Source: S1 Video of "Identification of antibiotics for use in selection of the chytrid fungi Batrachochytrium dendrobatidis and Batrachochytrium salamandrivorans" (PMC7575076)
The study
The authors expose two amphibian-killing chytrid fungi to a range of concentrations of five antibiotics (Hygromycin, Blasticidin, Puromycin, Zeocin, Neomycin), in liquid and on agar, as groundwork for selecting genetically modified cells. Chytrids alternate between a swimming zoospore with a flagellum and a sessile, walled sporangium that releases new zoospores.

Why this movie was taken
It is an example from the solid-media test. B. salamandrivorans (Bsal, isolate AMFP 1) zoospores were spread on half-strength TGhL agar containing an antibiotic and kept at 15°C, normally for four days (one growth cycle). Plates were flooded with water and filmed, to be scored against antibiotic-free control plates. Which antibiotic and concentration is shown is not stated. Single panel, transmitted white light, 10x objective, no fluorescent marker. The methods give one frame per second for 20 s, which fits the 21 frames. In the paper's stills, zoospores are described as small dots. Printed scale bar 10 µm.

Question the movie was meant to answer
After one growth cycle on this antibiotic plate, are zoospores released, and do any of the cells move?

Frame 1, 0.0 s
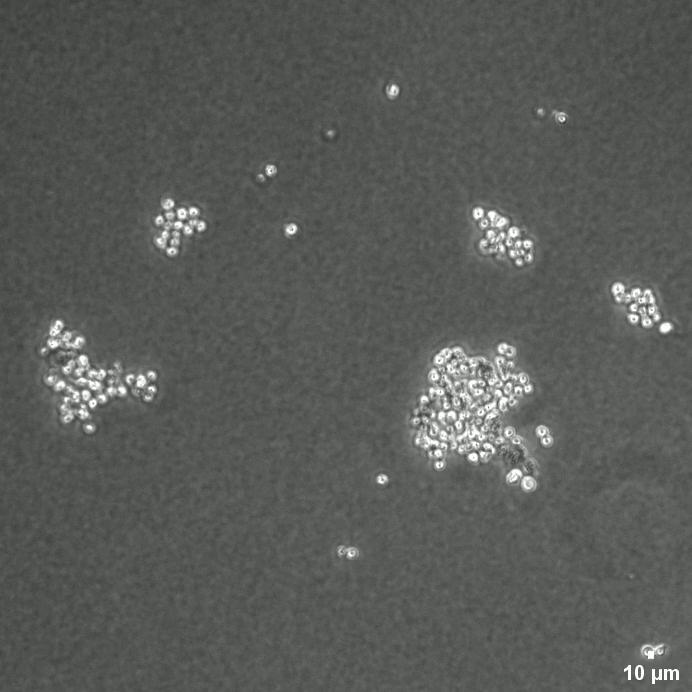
Batrachochytrium salamandrivorans alternates between two bodies: a wall-less zoospore that swims with a single flagellum, and the walled sporangium it becomes after it settles, withdraws the flagellum and encysts. The sporangium grows, divides its nuclei, partitions its cytoplasm into new zoospores and discharges them (PMC7493940), normally within about four days at 15°C. An effective antibiotic could break this cycle at several points, by killing settled cells, stalling growth, blocking zoospore formation or leaving zoospores unable to swim. Flooding the plate gives any released zoospores water to swim in, so motility reports whether the cycle was completed.

Here the population is mostly sessile: rounded, refractile cells sit in clumps from about a dozen to over a hundred, with a few singles and pairs between them. Against the printed bar, a single cell is about 17 µm across, well above a zoospore (3–5 µm in the related B. dendrobatidis, PMC7858660), which would make these small sporangia. The bar may mislead, however: in the study's other movie the 10 µm bar is drawn 2.5 times longer, and if both used the stated 10x objective, these cells are about 7 µm, closer to newly encysted zoospores. Two larger bodies border the biggest clump beside dark, granular patches, which could be maturing, emptied or degenerating sporangia. The water between clumps is nearly empty, with no obvious swarm of zoospores; a tiny speck could be a zoospore or debris. One still frame cannot show swimming or viability, so the following seconds must test for movement.

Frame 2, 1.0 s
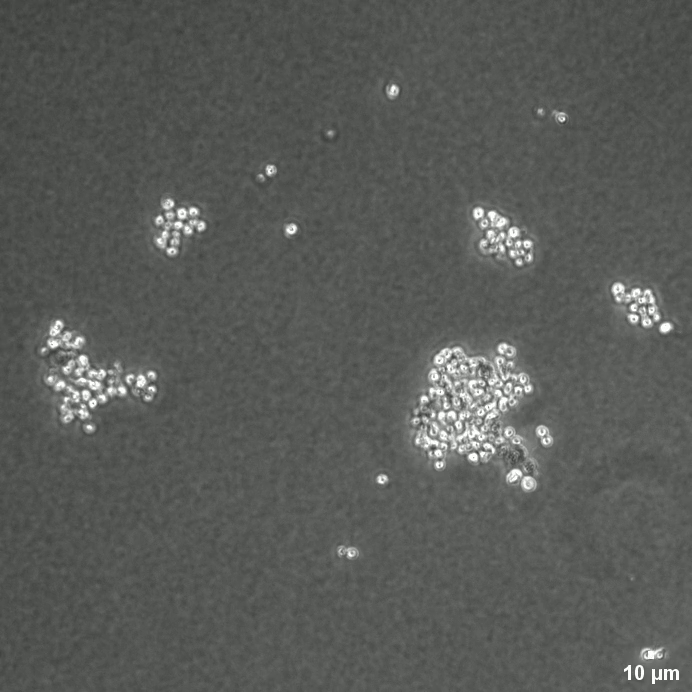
No swimming is evident over this second; the only clear displacement looks like passive transport in the flooding water. A joined pair of cells near the scale bar, not attached to any clump, shifts by roughly 5-7 µm without turning or separating, although the printed bar hides part of it. A tiny speck nearby moves the same way, about half as far. A shared direction suggests a slow local current, with the different speeds perhaps reflecting different heights above the agar. A flagellated zoospore would more likely take its own course, but one step cannot exclude weak swimming by the speck.

Cells in the clumps, and the single cells, hold their positions, as expected of encysted cells or sporangia attached to the agar or each other. The two larger bodies and the granular patches beside the biggest clump are also unchanged, with no visible discharge. Stillness shows attachment, not death: living sporangia do not move either.

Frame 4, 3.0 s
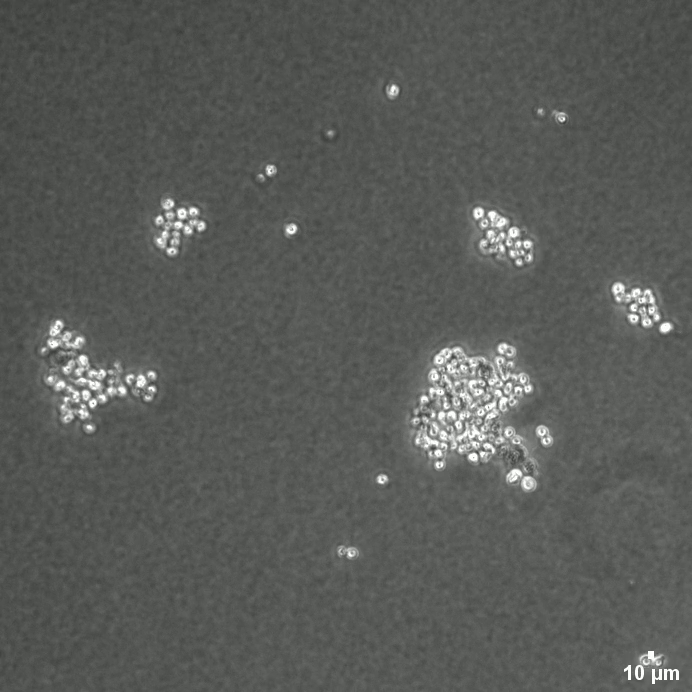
The loose pair of cells is still being carried by the water, and its steadiness strengthens the case for passive drift. Over these two seconds it moves about 11 µm further in the same direction, at 5–6 µm/s by the printed bar, and its two rounded cells keep their spacing and orientation. The nearby speck again follows at about half that speed. A steady 3 µm/s along the pair's path is too directed for Brownian jiggling. It also differs from the swimmers in this study's movie of control-like release, which abandon their positions from one second to the next and head in many directions. The speck is therefore probably debris or a non-swimming cell, and its identity stays open.

Everything else holds its place, so the same current does not dislodge the clumps or the singles, which fits cells adhering to the agar. No sporangium visibly discharges, and no small body appears in the open water, so active zoospores remain undetected here.

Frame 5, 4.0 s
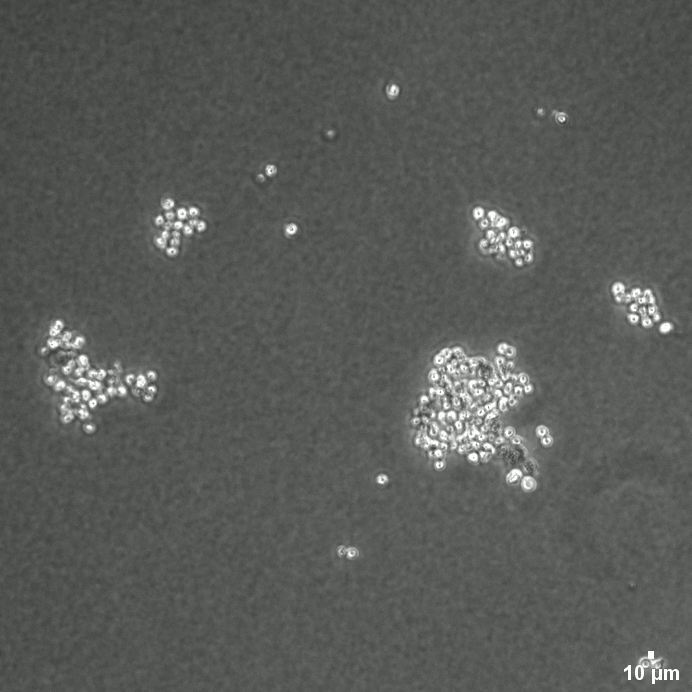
The flooding water is still the only visible driver of movement. The loose pair continues along its path, with its cells keeping their spacing and orientation, and covers just under 5 µm this second, a little less than its earlier average. The nearby speck moves about 3.5 µm the same way, roughly three-quarters as far, so the earlier two-to-one speed difference was not a fixed property of the two objects. A fluctuating current could explain this, as could changing height above the agar. The speck gains a darker flank, which fits a small change in focus or orientation and says nothing about a beating flagellum.

The attached cells, in clumps and alone, keep their places and shapes, and no sporangium visibly opens. Four seconds without a swimmer argues against abundant active zoospores in this field, but not against slower development, earlier release or living sporangia that have yet to discharge.

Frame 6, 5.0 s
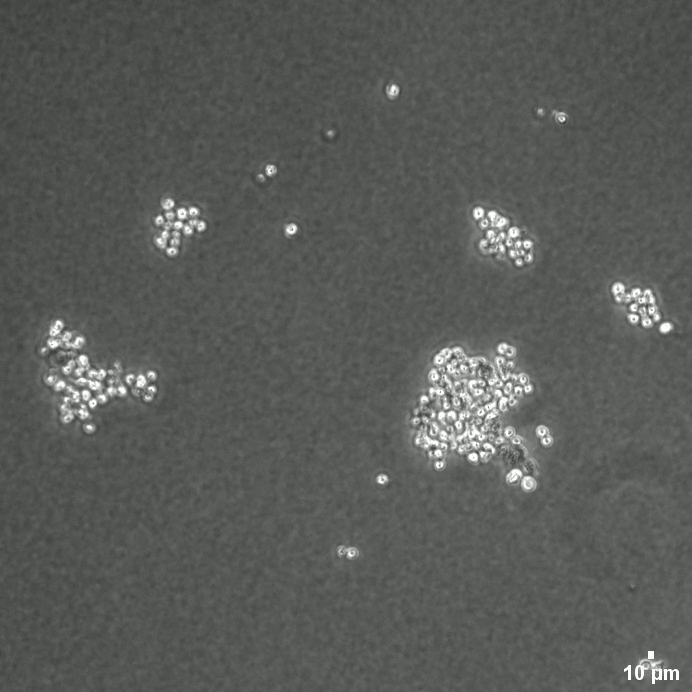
The flow slackens slightly this second, and nothing in this field shows movement powered by a flagellum. The loose pair of cells advances about 4 µm along its earlier path, down from 6 µm in the first second and just under 5 µm in the last, still without turning or separating. The speck moves roughly 2.6 µm the same way, also less than before. A slowdown shared by both objects fits a briefly weaker current, although one second is too short to say that the water is settling. It also fits passive cargo better than two independent swimmers.

The clumped and single cells keep their positions and outlines, and the granular patches beside the biggest clump neither spread nor shed small bodies. No zoospore release is visible in this second, which leaves arrested, dead and merely immature sporangia all possible.

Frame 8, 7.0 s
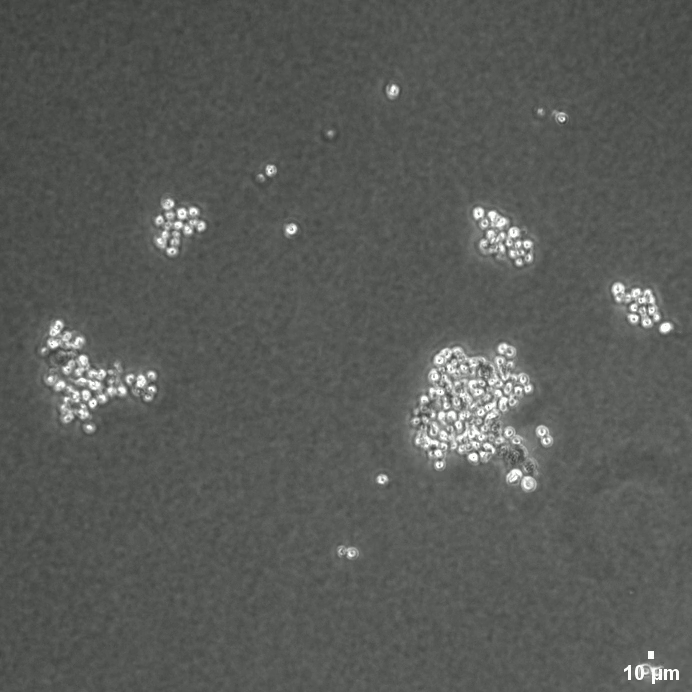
Flowing water, not flagellar swimming, still best accounts for all the movement seen. The loose pair of cells drifts about 8 µm over these two seconds, close to 4 µm/s, along its earlier path and without separating or turning, although the label hides part of it. The speck speeds up to about 5 µm/s in the same direction and covers nearly 11 µm, so it now travels faster than the pair after trailing it at first. A weak current that differs with height, with the speck moving between levels, could produce this reversal. Its contrast change over the same seconds, with the dark flank switching sides, fits such a shift in height or tilt and does not identify it as a zoospore.

The clumped and single cells stay in place, including the small cells lying beside larger ones in the open areas. If any of these are zoospores, they are not swimming now. No sporangium visibly discharges, but seven seconds cannot distinguish antibiotic arrest or death from living sporangia that are still developing.

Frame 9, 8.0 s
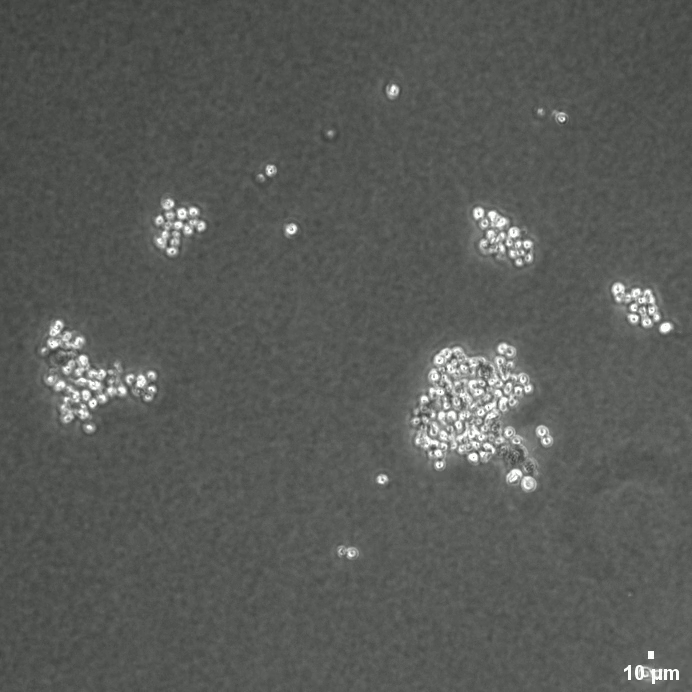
The attached Bsal cells remain sessile, and the only movement is still slow transport by the flooding water. The loose pair of cells and the speck each drift about 5 µm this second, in broadly the same direction, and the pair stays joined. The speck's path slants slightly more sideways than the pair's. The two have now been unequal in either order and are briefly equal, which argues against either of them sitting in a lasting fast or slow layer of water.

The single cell and the unequal pair beside the biggest clump do not move, and the clump's edge sheds no cells, so these cells probably adhere to the agar or one another. No sporangium visibly discharges. Eight seconds without a swimmer makes abundant motile zoospores in this field unlikely, but leaves the viability of the walled cells unresolved.

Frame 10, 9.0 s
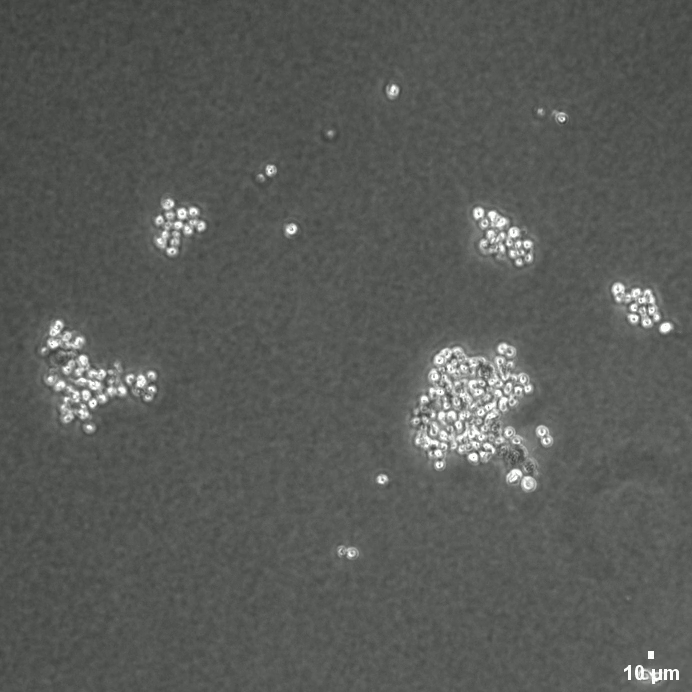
The Bsal cells still show no clear powered movement, although the two drifting objects no longer keep pace. The loose pair moves about 4 µm along its earlier path, its two cells still joined as far as the label lets us see. The speck covers about 7 µm in nearly the same direction. It may have moved to a level where the water runs faster, but this step alone cannot rule out weak swimming. It shows no sharp turn that would suggest a beating flagellum.

The small, dim bodies in the open area and beside single cells are the better zoospore candidates by size, yet they stay fixed. If they were loose in the same flow, they would be expected to drift too, so they are probably attached to the agar, perhaps as newly encysted or arrested cells, or lie outside the current. The clumps keep their outlines and no sporangium opens, so release remains unseen and viability undecided.

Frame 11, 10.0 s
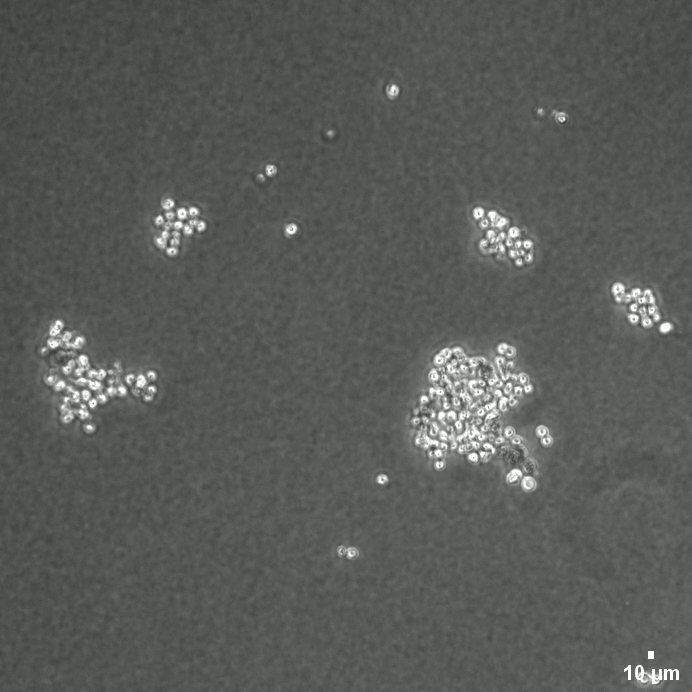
The speck makes its longest step so far, about 7.6 µm this second, while the joined pair of cells moves only about 5 µm along its earlier path. A small rise in the current could account for the pair, but not for a speck that moves half as fast again. The speck has probably drifted to a height where the water runs faster, which would fit its smaller, sharper image. Weak swimming is not strictly excluded, but the speck makes no turn or dart and keeps close to the heading it shares with the non-swimming pair.

The attached cells do not respond: the single cell and unequal pair beside the biggest clump stay put, which supports adhesion. No sporangium opens. Halfway through, zoospore release and active motility remain undetected, and viability remains unknown.

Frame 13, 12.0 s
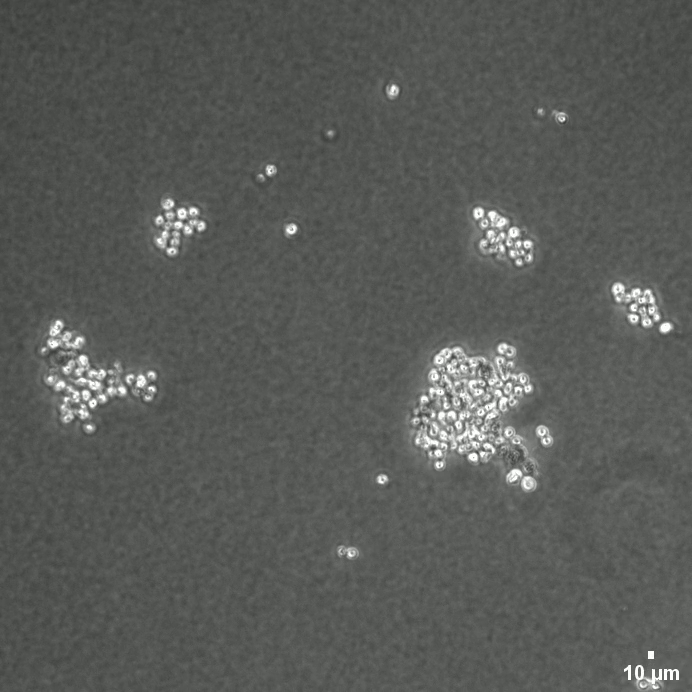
The flooding water keeps carrying the two loose objects, and no Bsal cell shows flagellar swimming. The speck travels about 10 µm over these two seconds and the joined pair of cells about 8.5 µm, both still heading broadly the way they have gone since the start. The speck has fallen back to about 5 µm/s, so its lead over the pair has narrowed; a brief stay in faster water explains that more easily than swimming. The speck's image is broader and less compact again, which fits small changes in height or tilt. The pair has reached the edge of the field, so it will soon stop serving as a flow marker.

The attached cells, including the small dim bodies beside singles, remain fixed. No sporangium opens and no new body enters the water, so the evidence still favours an absence of abundant motile zoospores here, without showing whether the walled cells are dead, arrested or still developing.

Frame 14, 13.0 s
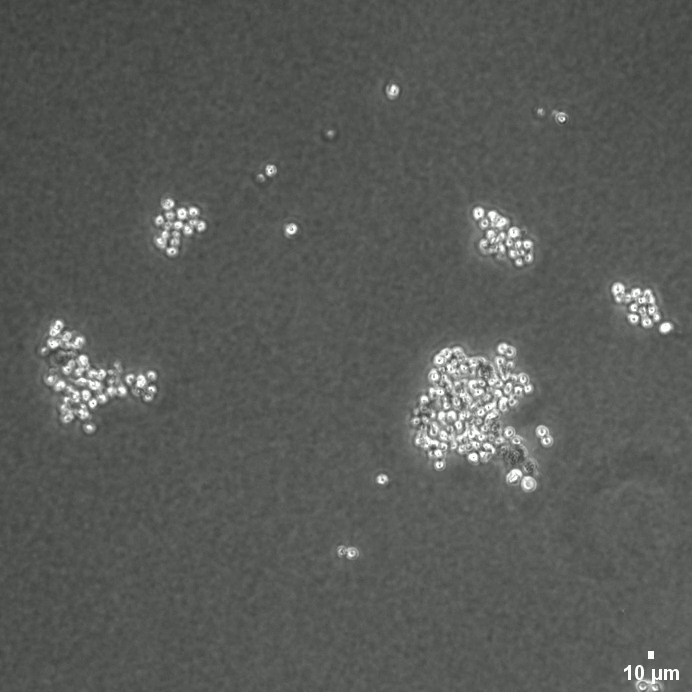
The flooding water is still the only thing moving anything here, and the Bsal cells show no flagellar swimming. The speck and the joined pair of cells each drift about 3.5 µm this second along their established course, although the pair is now cut off by the field edge. Equal distances again fit two passive objects in one slow flow. The speck's image tightens to a small point, having been broad a second ago. This back-and-forth fits a particle bobbing or tumbling through focus, but is too ambiguous to tell debris from a non-swimming zoospore.

The single cells and unequal pairs in the open area, including their small dim partners, keep the same spacing, and the nearby edge of the biggest clump sheds nothing. No sporangium visibly discharges. This adds another second without active zoospores, but leaves unresolved whether the walled cells are dead, arrested or still developing.

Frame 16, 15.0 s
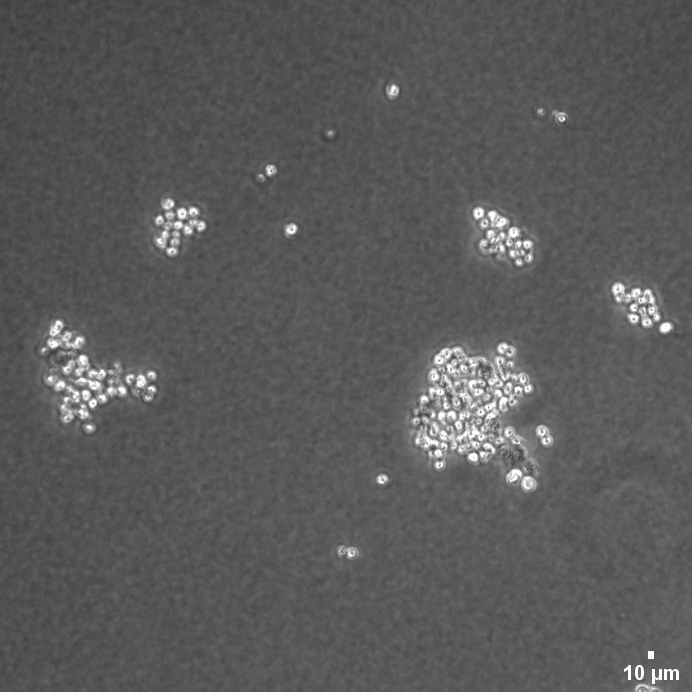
The Bsal cells again show no swimming, and the slow water flow accounts for the only displacement. The joined pair covers nearly 9 µm over these two seconds, the same pace as at 10–12 s, while the speck drifts about 8 µm, somewhat slower than then. The pair's steady pace points to an almost constant current, so the speck's ups and downs are probably its own changes of height within it. The speck grows faint and broad again, and the pair has almost left the field, so neither can be tracked reliably for much longer.

The attached cells, alone and in clumps, keep their places and outlines. In chytrids generally, mature zoospores can jostle inside the sporangium before discharge; no such stirring shows in the two larger bodies or the granular patches beside the biggest clump, although this magnification could miss it. Nothing visible therefore suggests imminent release, but death, arrest and immaturity all remain possible.

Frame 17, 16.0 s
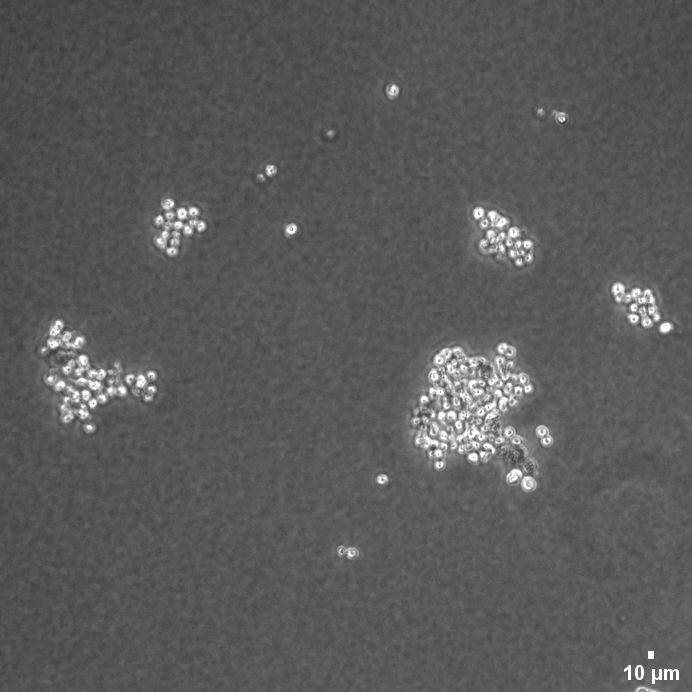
The Bsal cells show no powered movement this second, and the flooding water is still the simplest driver of what does move. The speck drifts about 5 µm along its established course, a little faster than its average over the previous two seconds but within its earlier range, with no turn or dart. It looks slightly broader, with a darker flank, which again fits a small change in height or tilt. The joined pair of cells shows only its upper rim at the field edge, which advances by another 4–5 µm, so the two still agree; after this the speck's motion will soon lack an independent check.

The single cell, the unequal pair and the facing edges of the two large clumps hold position, consistent with continued adhesion. No sporangium visibly opens and no new body enters the water between them. This adds to the evidence against abundant swimming zoospores here, but does not show whether the walled cells are dead, arrested or immature.

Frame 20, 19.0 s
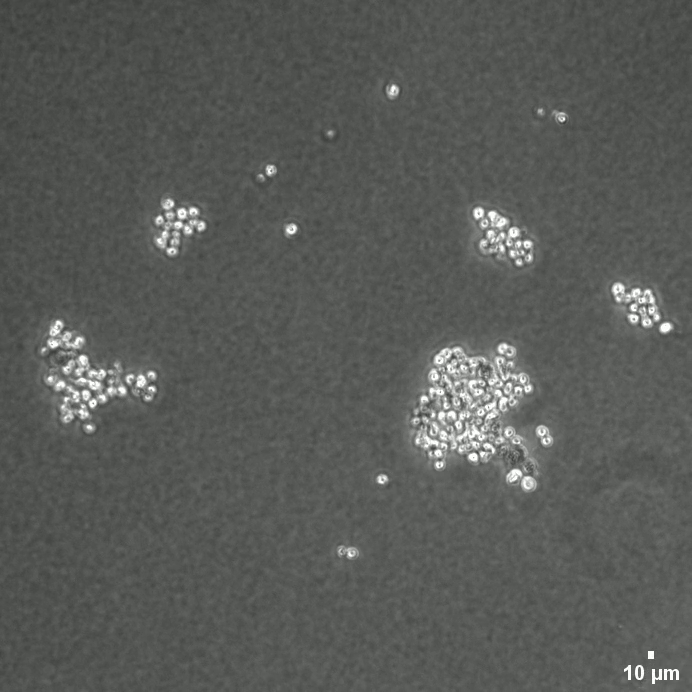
No Bsal cell shows swimming in these three seconds, and passive transport remains the simplest account of the one object still drifting in view. The speck travels about 13–14 µm, averaging 4–5 µm/s along its established course without a turn or dart. It may slow in the last second, but it is too faint to be sure. The joined pair has now left the field, so the speck's steady path rests on its earlier agreement with the pair, and its identity stays open.

The attached cells keep their positions and outlines, alone and in clumps. The larger bodies and granular patches beside the biggest clump show no stirring, opening or discharge. After 19 s this field therefore offers no evidence of release or active motility, as expected if the antibiotic blocked the cycle before functional zoospores emerged. Whether it killed, arrested or only delayed these cells needs the antibiotic-free control and a test of regrowth.

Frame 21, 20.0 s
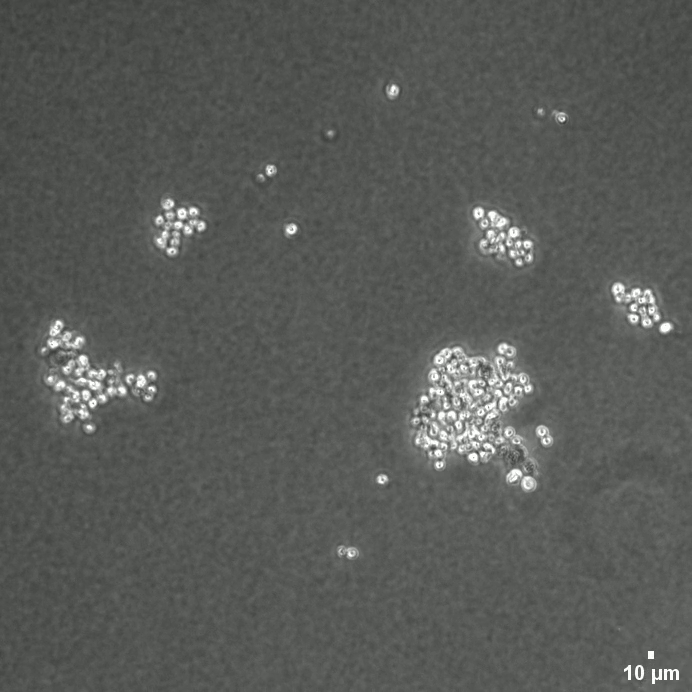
The Bsal cells end the recording as they began it, sessile and without any sign of flagellar swimming. The speck drifts another 4 µm along roughly its established course, so the possible slowing I noted at 19 s did not last. Its image tightens to a small point again, as expected of a passive particle changing height or tilt. The clumps, singles and small dim bodies beside larger cells keep their positions and outlines, and no sporangium opens.

This differs sharply from the study's movie of a plate with control-like release, where zoospores crowd the water around much larger sporangia and many change place every second; a comparable swarm here would have been obvious, although a zoospore far out of focus could be missed. For this field, then, the answer is no visible release and no active movement over 20 s. That fits a cycle blocked before functional zoospores emerged, but immobile walled cells could be dead, arrested or delayed, and the granular patches might be sporangia emptied earlier. Only the antibiotic-free control and regrowth could separate these.

